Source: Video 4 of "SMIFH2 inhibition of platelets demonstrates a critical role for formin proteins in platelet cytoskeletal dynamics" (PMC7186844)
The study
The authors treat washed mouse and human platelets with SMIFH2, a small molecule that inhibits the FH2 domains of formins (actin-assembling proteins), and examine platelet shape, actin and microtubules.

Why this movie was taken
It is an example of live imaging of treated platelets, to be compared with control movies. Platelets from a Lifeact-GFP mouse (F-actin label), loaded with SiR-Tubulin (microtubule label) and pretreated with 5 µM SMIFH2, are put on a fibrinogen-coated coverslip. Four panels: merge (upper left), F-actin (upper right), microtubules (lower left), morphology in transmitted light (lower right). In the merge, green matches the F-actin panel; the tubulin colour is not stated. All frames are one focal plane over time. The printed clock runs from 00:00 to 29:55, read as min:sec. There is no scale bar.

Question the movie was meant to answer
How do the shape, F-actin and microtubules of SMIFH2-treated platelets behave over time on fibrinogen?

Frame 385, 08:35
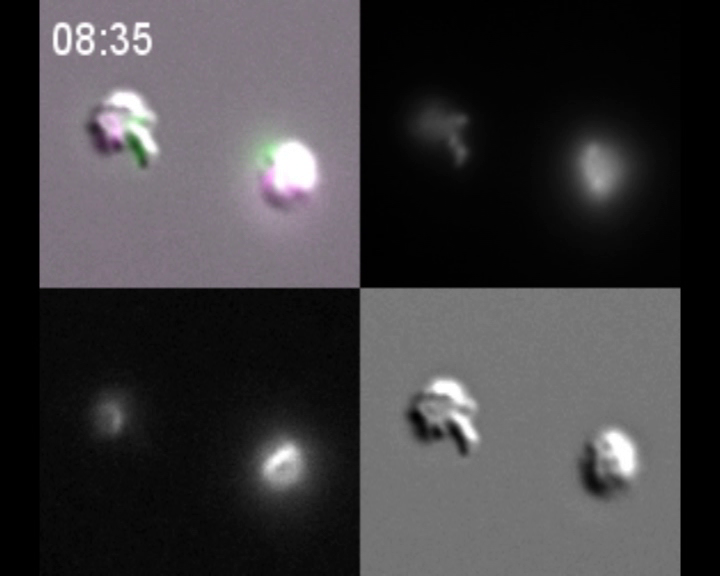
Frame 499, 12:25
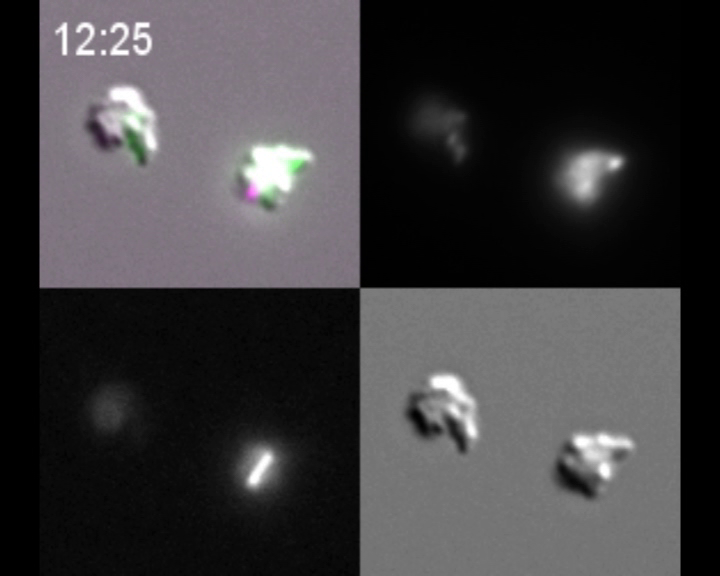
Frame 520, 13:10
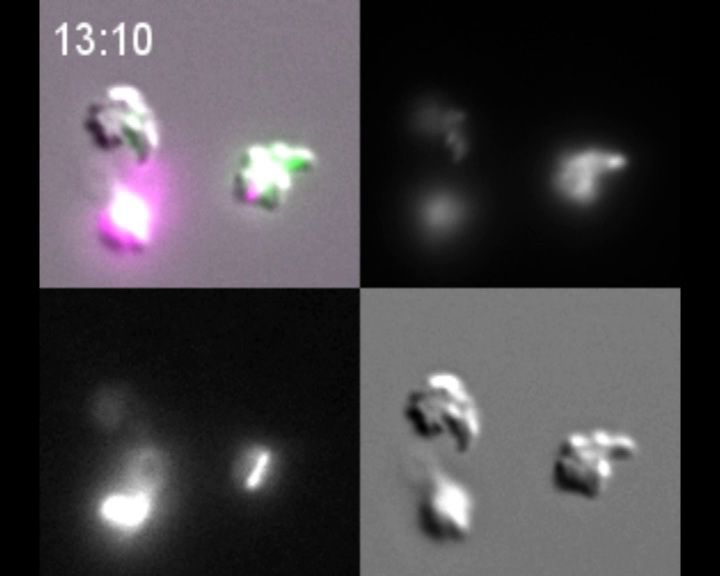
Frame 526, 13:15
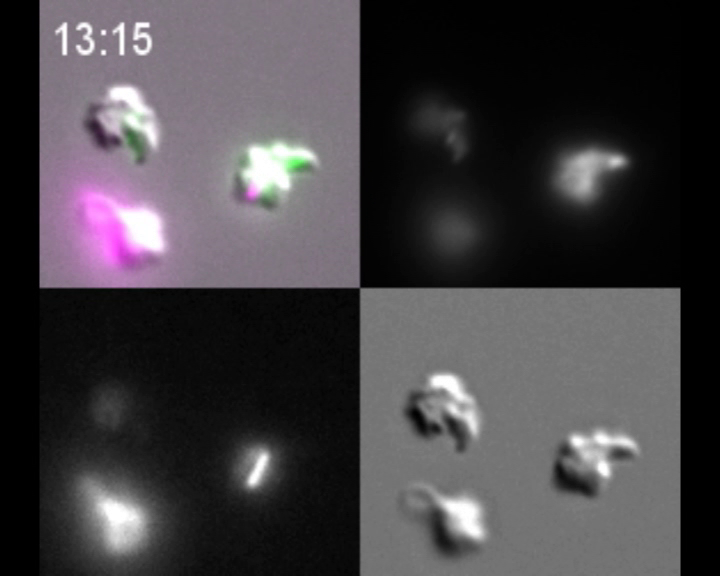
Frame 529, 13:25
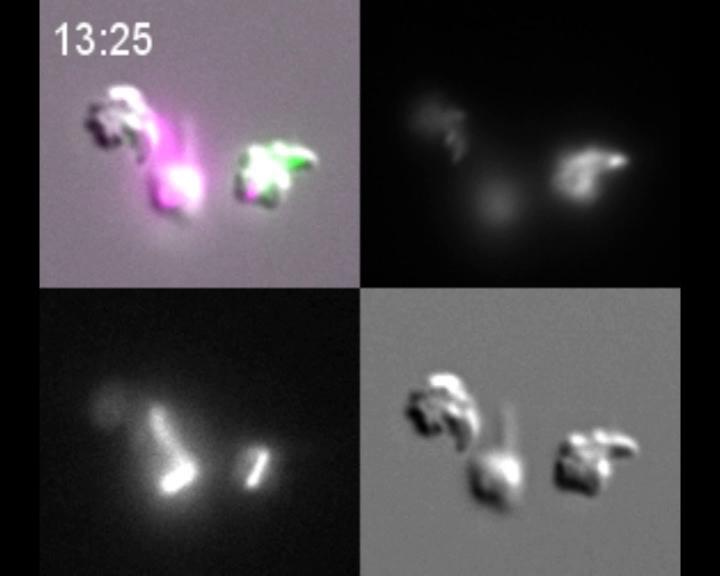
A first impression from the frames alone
The microtubule ring seems to roll through edge-on, with its out-of-focus side changing from one flank to the other. Frames: at 08:35-10:10 a bright arc lies on one side of the ring and fainter tubulin on the opposite side. By 11:10-12:25 only a straight bar remains, no longer than the ring was wide. From about 13:10 a faint rounded haze appears on the flank opposite the earlier faint side, and the bar turns slightly. Inference: the disc tips to vertical and slightly beyond while the cell assembles its actin-tipped protrusion. This extends the tipping idea in the notes, since squeezing a ring flat would not predict a side switch. The haze may partly be the non-bleaching body signal seen later, which would weaken this. If actin pulling at one contact tips the disc, SMIFH2-treated cells may fail to lie flat before spreading.

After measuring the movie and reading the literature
Drug-treated platelet's microtubule ring appears to tip upright
In 2 of 3 inhibitor-treated platelets, in two movies, the microtubule ring is seen as an open hoop on one side, then a bar, then with its fainter part on the other side, as if it tipped through upright, although depth was never imaged and the cause is untested.

A resting platelet is a disc held open by a hoop of microtubules, which normally twists into coils after landing on fibrinogen. The question was whether the hoop of one inhibitor-treated platelet instead tips up onto its rim and leans the other way. The direct test, a z-stack, does not exist, so tilt remains an inference from one focal plane.

The picture change is real. At frames 385-439 a bright arc marks one rim and a fainter rim lies to its lower right. By 493 only a bar is left. From about 511 faint signal lies on the upper left until about 660. The bar stays no longer than the hoop was wide, which argues against flattening in the plane of the glass. The switch begins before the bright cell that passes at 13:10.

The main worry was that the late haze is only diffuse body glow. That glow, aligned for drift, gives a left/right ratio of 0.97 at the bar; 1.40 is observed, and the extra signal fades with the bar. Moving the glow by 5-6 pixels could mimic it, and the bar does shift within the body. With that freedom allowed to both models, a leaning hoop fits 14-20% better at 571-625, but ties with the upright one at 457-493. The first tipping is well supported; the second lean is probable and small.

Two of three treated cells show a switch. The other is in Video 3, where fitted angles pass from 120-128 to 48 degrees but not smoothly, and a tubulin tail confuses the start. The main movie's first platelet shows none. Controls were judged by eye: one control band also passes from ring to bar and reopens within about 30 s, and another tilts then twists. No drug effect can be claimed.

The proposed cause fits poorly. Lifeact shows no extension until frame 457, after fitted tilt had risen to 49 degrees by 439, so that protrusion did not start the tipping. What moves the hoop is untested. SMIFH2 also inhibits myosin 2 (abstract).

The paper says treated rings are less obvious and do not coil, and Figure 3B prints the Video 3 sequence without comment. Searches found no report of whole-band rolling, but a key coiling paper could not be opened. What is left as new is modest: some 'less obvious' rings may be hoops seen from the side.

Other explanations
1. Edge-on bar plus off-centre residual body haze in the second half (about 18%). For: body glow is real; template at amplitude 1.4-1.9 shifted 4-7 px explains most of the left haze; the bar moves within the body. Against: unshifted template gives no asymmetry, haze bleaches with the bar, worse fit at 511-625 with equal freedom.
2. Out-of-plane buckling or saddle (known coiling) instead of a rigid tilt (about 10%). For: bar slightly bent at 551-563; control bands twist. Against: no second loop, constant length. Not excluded without z-stacks.
3. In-plane flattening of the hoop (<3%): a closed hoop would lengthen by up to about half; it stays 38-41 px.
4. Focus drift swapping the sharp rim (<4%): would not collapse the hoop to a bar; autofocus was used; but DIC sharpness did fall early.
5. Glow of the cell passing at 13:10-14:00 (<1%): sign already changed by 511 and persists to about 660.

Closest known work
PMC7186844 (opened, source): nearest; prints one such sequence in Figure 3B but does not describe or interpret it. Left as new: the side switch measured in a second cell and read as tilt.
PMC5860797 (opened in part): band coils out of plane on activation as an overcurved circle; same structure leaving its plane, but by coiling, not whole-hoop tilt.
PMC11285727 (opened in part, review): coiling by motors and actomyosin; no whole-band tilt in passages found.
PMC7281675 (opened in part): platelets on fibrinogen attach and detach intermittently before spreading, a plausible setting for rocking; band tilt not found in the passages returned.
PMC8121067 (abstract only): SMIFH2 also inhibits non-muscle myosin 2.
PMC3897189 (Diagouraga 2014): could not be opened, so it is not excluded as prior art.

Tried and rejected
Left/right test about the intensity centroid diluted the early asymmetry (0.02-0.06) because the centroid included the far rim; repeated about the bright arc. First tilt fit gave the tilt model less body freedom than the rival, and the rival then won at 457-511 (5.92 vs 7.01 at 457; 4.91 vs 5.79 at 511); with equal freedom the rival ties at 457-493 and loses from 511. Video 3 axis tracking failed after frame 319 and was not used for those frames. Actin-first cause rejected for the initial tipping. Literature searches found no report of whole-band rolling in titles and abstracts.

